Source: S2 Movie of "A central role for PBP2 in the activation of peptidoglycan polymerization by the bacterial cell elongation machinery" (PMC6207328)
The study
The authors examine the Rod system, the protein complex that builds cell wall during elongation of rod-shaped bacteria. It includes the glycan polymerase RodA, the crosslinking enzyme PBP2 and the actin-like protein MreB. They ask how its activity is controlled, using cells with altered Rod system proteins.

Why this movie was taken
It shows MreB in live cells (strain PR78) whose PBP2 carries a single amino-acid change, L61R; a companion movie shows cells with normal PBP2. The greyscale signal is MreB carrying an internal mNeonGreen tag (sandwich fusion), induced with IPTG. Conventional TIRF microscopy lights only about 200 nm nearest the coverslip, so mainly MreB at or near that side of the cell surface is seen. Single panel, several cells, 59 frames. The methods give 1 s intervals for about 1 min under continuous illumination, at 37°C. No scale bar or clock is printed.

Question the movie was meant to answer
How is MreB distributed at the surface of PBP2(L61R) cells, and how, if at all, does that distribution change over time?

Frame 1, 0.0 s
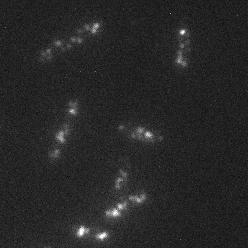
MreB in these PBP2(L61R) cells is gathered into separate assemblies on the surface facing the coverslip: each rod shows as a row of foci and short patches with dim gaps between them, rather than an even coat or one continuous helix. MreB polymerises into short, curved filaments on the inner face of the cytoplasmic membrane. From other work, these filaments lie roughly across the long axis and position the Rod complex, in which RodA polymerises glycan strands and PBP2 crosslinks them into the wall. Synthesis in turn drives the filaments around the circumference, typically at tens of nanometres per second, so MreB motion serves as an indirect readout of working Rod complexes.

L61R could alter how PBP2 controls RodA, and the movie asks whether MreB still assembles and travels. Assembly is already evident, with several foci in most cells; some are much brighter, probably because more filaments are bundled or crowded below the resolution limit, although uneven contact with the coverslip would also brighten them. Some patches look extended across the rod, but filament orientation cannot be resolved. A single frame cannot show movement; circumferential travel should appear as foci crossing the cell width and leaving the thin illuminated layer.

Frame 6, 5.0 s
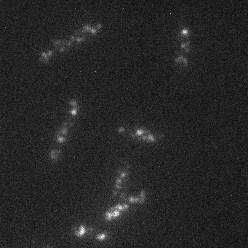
MreB assemblies are moving in these PBP2(L61R) cells, and within 5 s the pattern on most rods has been partly rearranged while the rods stay in place. In the upright rod with one bright focus near its end, that focus shifts steadily across the cell width. In the short rod lying crosswise, several foci shift mainly across the long axis, and the brightest position passes from one focus to its neighbour. Foci in different cells move in different directions, which argues against stage drift.

The short, mostly sideways steps fit filaments carried around the circumference by active Rod complexes, so L61R evidently does not abolish this motion. Some patches dim or split, as in the middle of the long rod beside it; filaments probably separate or curve out of the TIRF layer, although disassembly or bleaching could contribute. Speed relative to normal PBP2 cannot be judged here.

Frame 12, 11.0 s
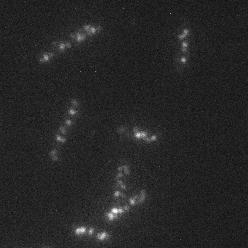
MreB assemblies are travelling across these PBP2(L61R) cells in both directions, even within one rod. In the uppermost oblique rod, a focus near one end moves steadily toward one flank while another, closer to mid-cell, moves toward the other. Rolling of the whole rod would carry both the same way, so each assembly is moving on its own, as expected if separate Rod complexes drive them around the circumference.

In the short crosswise rod, the isolated focus near one end fades progressively while the brightest focus beside it continues across the width toward midline and beyond. In the small upright rod that meets the lower oblique rod, the former main focus weakens while new foci appear from about 8 s toward the opposite end, one near each flank, and move inward. A focus also brightens in a formerly dim stretch of the long rod as it moves in from one flank. Filaments are therefore probably curving into the TIRF layer at the flanks, and bleaching alone cannot explain the fading; local assembly and disassembly may still contribute where no movement is seen.

In the isolated upright rod, the broad patch at one end condenses into a compact focus by 8 s, while the bright focus at the other dims and resolves into an oblique pair, so filaments probably converge and separate too.

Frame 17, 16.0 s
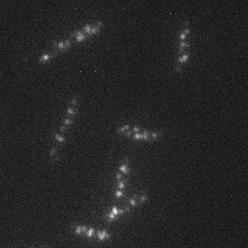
MreB is re-populating stretches of surface that had emptied seconds earlier, so these PBP2(L61R) cells keep redistributing filaments rather than simply losing them. In the short crosswise rod, the end that had faded regains an elongated patch, clearest by 15-16 s. It lies near the flank opposite the brightest focus, which is itself moving toward its own flank and dimming.

In the small upright rod, the hook-shaped patch at one end is still broad at 14 s but has become more compact and brighter by 16 s, as signal from opposite flanks draws toward the midline; two foci near the other end also move across the width. Neighbouring filaments are probably converging there below the resolution limit, although new assembly on the membrane could add to the brightening.

The compact focus in the isolated upright rod broadens into an oblique pair from about 14 s, so its earlier condensation was temporary. That fits assemblies moving past or away from one another rather than fusing stably. Rod synthesis remains an inference from this motion.

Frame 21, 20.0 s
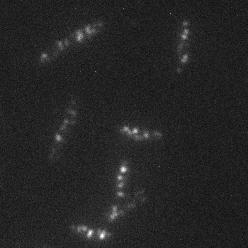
MreB filaments leave these PBP2(L61R) cells' near surface at one flank while others enter at the opposite flank, as expected if assemblies circle the rod. In the short crosswise rod, the long-bright focus has crossed almost the whole visible width since 0 s and dims near one flank by 20 s. Two assemblies closer to one end move inward from the other flank and brighten, so the brightness pattern has largely swapped sides. Another focus in the same rod travels the opposite way.

In the isolated upright rod, the pair at one end stays elongated, while a focus nearer the other end shifts across the width and the middle one fades.

The lower oblique rod dims along its whole length by about a third from 16 to 20 s, most strongly in one half, where both foci blur away. Several of its assemblies had just reached the same flank, so their departure around the rod is the likeliest cause. Because the whole rod dims together, slight lifting from the coverslip could contribute. The small upright rod that meets it gains a much brighter end focus over the same seconds, so field-wide bleaching or defocus is unlikely.

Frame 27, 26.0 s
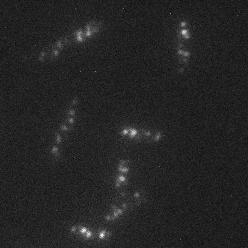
MreB keeps arriving at and leaving the near surface of these PBP2(L61R) cells, and neighbouring assemblies in one rod move on their own schedules. In the small upright rod, the end focus dims and widens into a short band across the cell, the next focus brightens and shifts toward the midline, and the one at the far end of the row is almost gone by 25-26 s after moving to a flank. Filaments that met at the bright end have probably begun to separate along the circumference, while others converge or enter the TIRF layer next door.

The emptied half of the lower oblique rod regains a compact focus from about 23 s. It appears close to the flank opposite the one where the earlier foci were last seen, as expected of a newly arriving filament. The rod's total signal remains about half its starting level, so this return does not by itself rule out partial lifting.

In the long rod, the main focus fades as another builds near the adjacent end, either by entry or by new assembly. Not every assembly moves at the same rate: one bright focus in the lowest rod shifts only slightly, so some filaments may be slow or briefly paused.

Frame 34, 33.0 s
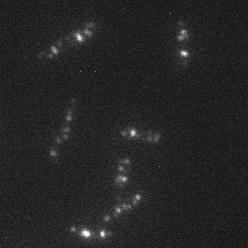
MreB assemblies converge in some of these PBP2(L61R) cells and spread in others, so many bright foci are probably temporary crossings of several filaments rather than fixed structures. In the isolated upright rod, signal closing in from opposite flanks first forms a band and then one intense focus by 31-33 s, while the neighbouring bright focus dims and breaks into a loose cluster. In the lowest rod, an oblique pair closes into a single brighter focus. The focus beside it, which had moved little, now slides toward one flank, so its slowness was not a lasting pause.

In the lower oblique rod, the focus that returned at the flank brightens as it moves toward the midline, and faint foci fill the gap behind it. Brightening together with inward travel is what a filament moving deeper into the TIRF layer should show, and settling of the cell onto the coverslip would not produce the sideways step.

The short crosswise rod keeps its brightest focus while the one beside it fades, so exchange remains local. Merging below the resolution limit cannot be distinguished from filament growth or true bundling.

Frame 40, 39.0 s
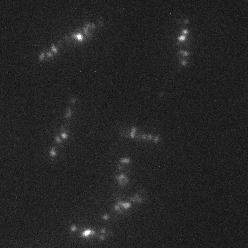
MreB's bright foci keep breaking up and re-forming, which supports the view that many are temporary meetings of filaments. In the isolated upright rod, the intense focus seen at 33 s weakens into a short band, while the neighbouring loose cluster tightens into a bright oblique pair and a focus builds toward the near end. In the lowest rod, one focus splits across the cell width from about 36 s and fades; its much brighter neighbour is itself moving slowly and steadily across the width, so brightness does not mean that an assembly has stopped.

A focus in the uppermost oblique rod is the clear exception. It has held nearly the same place for at least 20 s and has grown brighter, so it could be a paused bundle or a site where filaments keep crossing.

The short crosswise rod's main focus stretches into a band across the width, as expected if filaments separate along the circumference. In the lower oblique rod, the recovered end focus fades after 36 s while the mid-cell patch brightens. Filaments probably left the TIRF layer or disassembled there, though slight lifting of that end remains possible.

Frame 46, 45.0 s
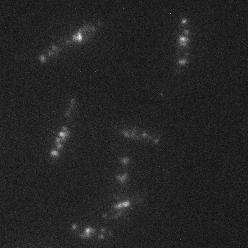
MreB's brightest foci are now loosening too, so in these PBP2(L61R) cells they look like crowded meeting points rather than fixed structures. The lowest rod's dominant focus keeps moving across the width, dims and spreads into a ragged cluster by 45 s. Its filaments are probably separating as they travel on. The uppermost oblique rod's persistent focus still holds its place but becomes dimmer and less compact. Cumulative bleaching may contribute to the dimming, but not to the change in shape.

The short crosswise rod's band across the width disperses into a diffuse patch by 43-44 s, as expected if filaments drift apart or leave the TIRF layer. MreB still appears elsewhere: the isolated upright rod gains a focus near one end while its oblique pair gives way to one dominant focus. In the long rod on the opposite side of the field, small foci fill the gap between mid-cell and end from about 42 s, with at least one of them moving in across the width, and the end focus shifts slightly the same way or stays put. Filament entry is therefore the likelier source of these gains, although local assembly could add to them.

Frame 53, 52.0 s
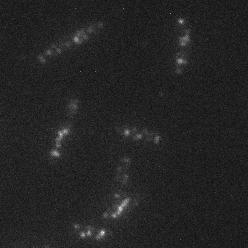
MreB in these PBP2(L61R) cells disperses from old bright sites and gathers at new ones. In the lower oblique rod, the short mid-cell band brightens and joins neighbouring foci into a beaded line oblique to the cell axis by 50 s, while a small focus appears near one flank. The line's parts move in opposite directions: the segment toward one end continues to one flank while the bright middle focus crosses toward the other. It is therefore probably a momentary alignment of separate filaments passing one another, and not one long filament, though some end-to-end contact cannot be excluded.

The short crosswise rod's diffuse patch condenses into one clear focus by 50-51 s, with others sharpening along the cell, so its earlier dispersal was temporary. In the lowest rod, the former dominant focus breaks into small foci while an oblique patch toward the other end brightens.

The uppermost oblique rod's long-lived focus finally gives way from about 47 s: signal at its site shifts to one flank and fades, and a separate, dimmer focus slightly farther along the rod, crossing the other way, becomes the brightest. The small upright rod's two foci fade into scattered signal. Bleaching may add to these losses, but the simultaneous gains and sideways travel point to continued filament movement.

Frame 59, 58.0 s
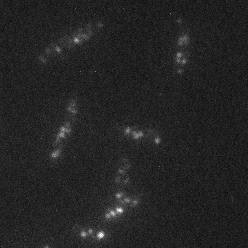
MreB in these PBP2(L61R) cells is still redistributing at the end of the minute-long recording. In the lower oblique rod, the beaded line breaks up from about 54 s as its outer segment loses its link to the brightest focus. By 58 s, three foci spread across the width on one side of the break and a short row lies on the other. The brightest focus has drifted slowly to the midline and brightened, while a neighbour moves across in the opposite direction, which supports a chance alignment of separate filaments rather than one long polymer.

In the isolated upright rod, one end focus fades steadily while the bright focus near the other end splits into a small cluster. The lowest rod's oblique patch instead condenses into a compact focus as it moves toward the midline, so separation and convergence continue together.

In the uppermost oblique rod, the neighbouring focus that replaced the long-lived one sharpens at its own site, a short distance along the rod; the earlier focus has not returned.

L61R clearly permits MreB assembly and directed movement across the cell, in both directions and still under way at 58 s. Whether it alters filament number or length cannot be read from foci this close to the resolution limit.

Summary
MreB polymerises into short filaments on the inner face of the membrane, and other work shows that Rod-complex wall synthesis carries them around the rod. At 0 s, MreB in these PBP2(L61R) cells lies in separate foci and short patches. From the first seconds, most foci move across the cell width and hardly at all along it. Neighbours in one rod often travel in opposite directions, so neither drift nor rolling of the cell can explain it. The clearest examples sweep most of the visible width in 20-25 s, appearing near one flank, brightening near the midline and dimming toward the other. Between 16 and 20 s this swaps the bright flank of the short crosswise rod. The lower oblique rod dims by about half from 11 to 20 s as several assemblies reach one flank together. From 26 to 45 s, foci converge, split into bands and re-form, so many bright spots are probably temporary crossings. A beaded line forms in the lower oblique rod by 50 s from parts moving in opposite directions, and breaks up from about 54 s. MreB is still redistributing at 58 s; total signal has fallen by roughly 30%, so bleaching is at most a modest part of the change.

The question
MreB forms discrete, unevenly bright assemblies along the near surface of PBP2(L61R) cells, and their pattern is rearranged within seconds, mainly because assemblies travel around the circumference in both directions. Tracked foci move about four times faster across the axis than along it, and about a fifth barely move. The companion movie with normal PBP2, measured the same way, shows the same mainly crosswise motion with a median speed within about 10% and overlapping uncertainty, so no clear difference in speed or slow fraction appears; with one field of each and crowded foci, a modest difference could be missed. Other work finds that L61R favours the open, active state of RodA-PBP2 and raises glycan polymerisation in vitro (PMC10257715). Continued MreB motion fits working Rod complexes, but the movie does not measure wall synthesis, and foci at the resolution limit do not report filament number, length or orientation.

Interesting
First, one focus in the uppermost oblique rod stays within a small fraction of the cell width from about 20 to 45 s and roughly doubles in brightness, while most others cross the cell. From about 47 s signal at its site shifts to one flank, and a neighbour a little farther along the rod takes over as the brightest. It could be a paused bundle or a site of repeated crossing. I am fairly sure of the persistence, not the cause; single-molecule tracking of MreB and PBP2 would help.

Second, the lower oblique rod dims along its whole length around 11-20 s, and a focus returns from about 23 s at the flank opposite the one where earlier foci were last seen. Several filaments leaving together is the likeliest reading, but partial lifting of the cell could add to it; confidence is moderate. A membrane dye imaged simultaneously in TIRF would test lifting.

Third, the beaded line in that rod is made of foci that move in opposite directions and then separate, so it is probably a chance alignment. I am fairly sure that it is not one polymer; weak filament attraction is less certain. Structured-illumination TIRF, with simulated independent filaments as a baseline, could test whether alignments exceed chance.

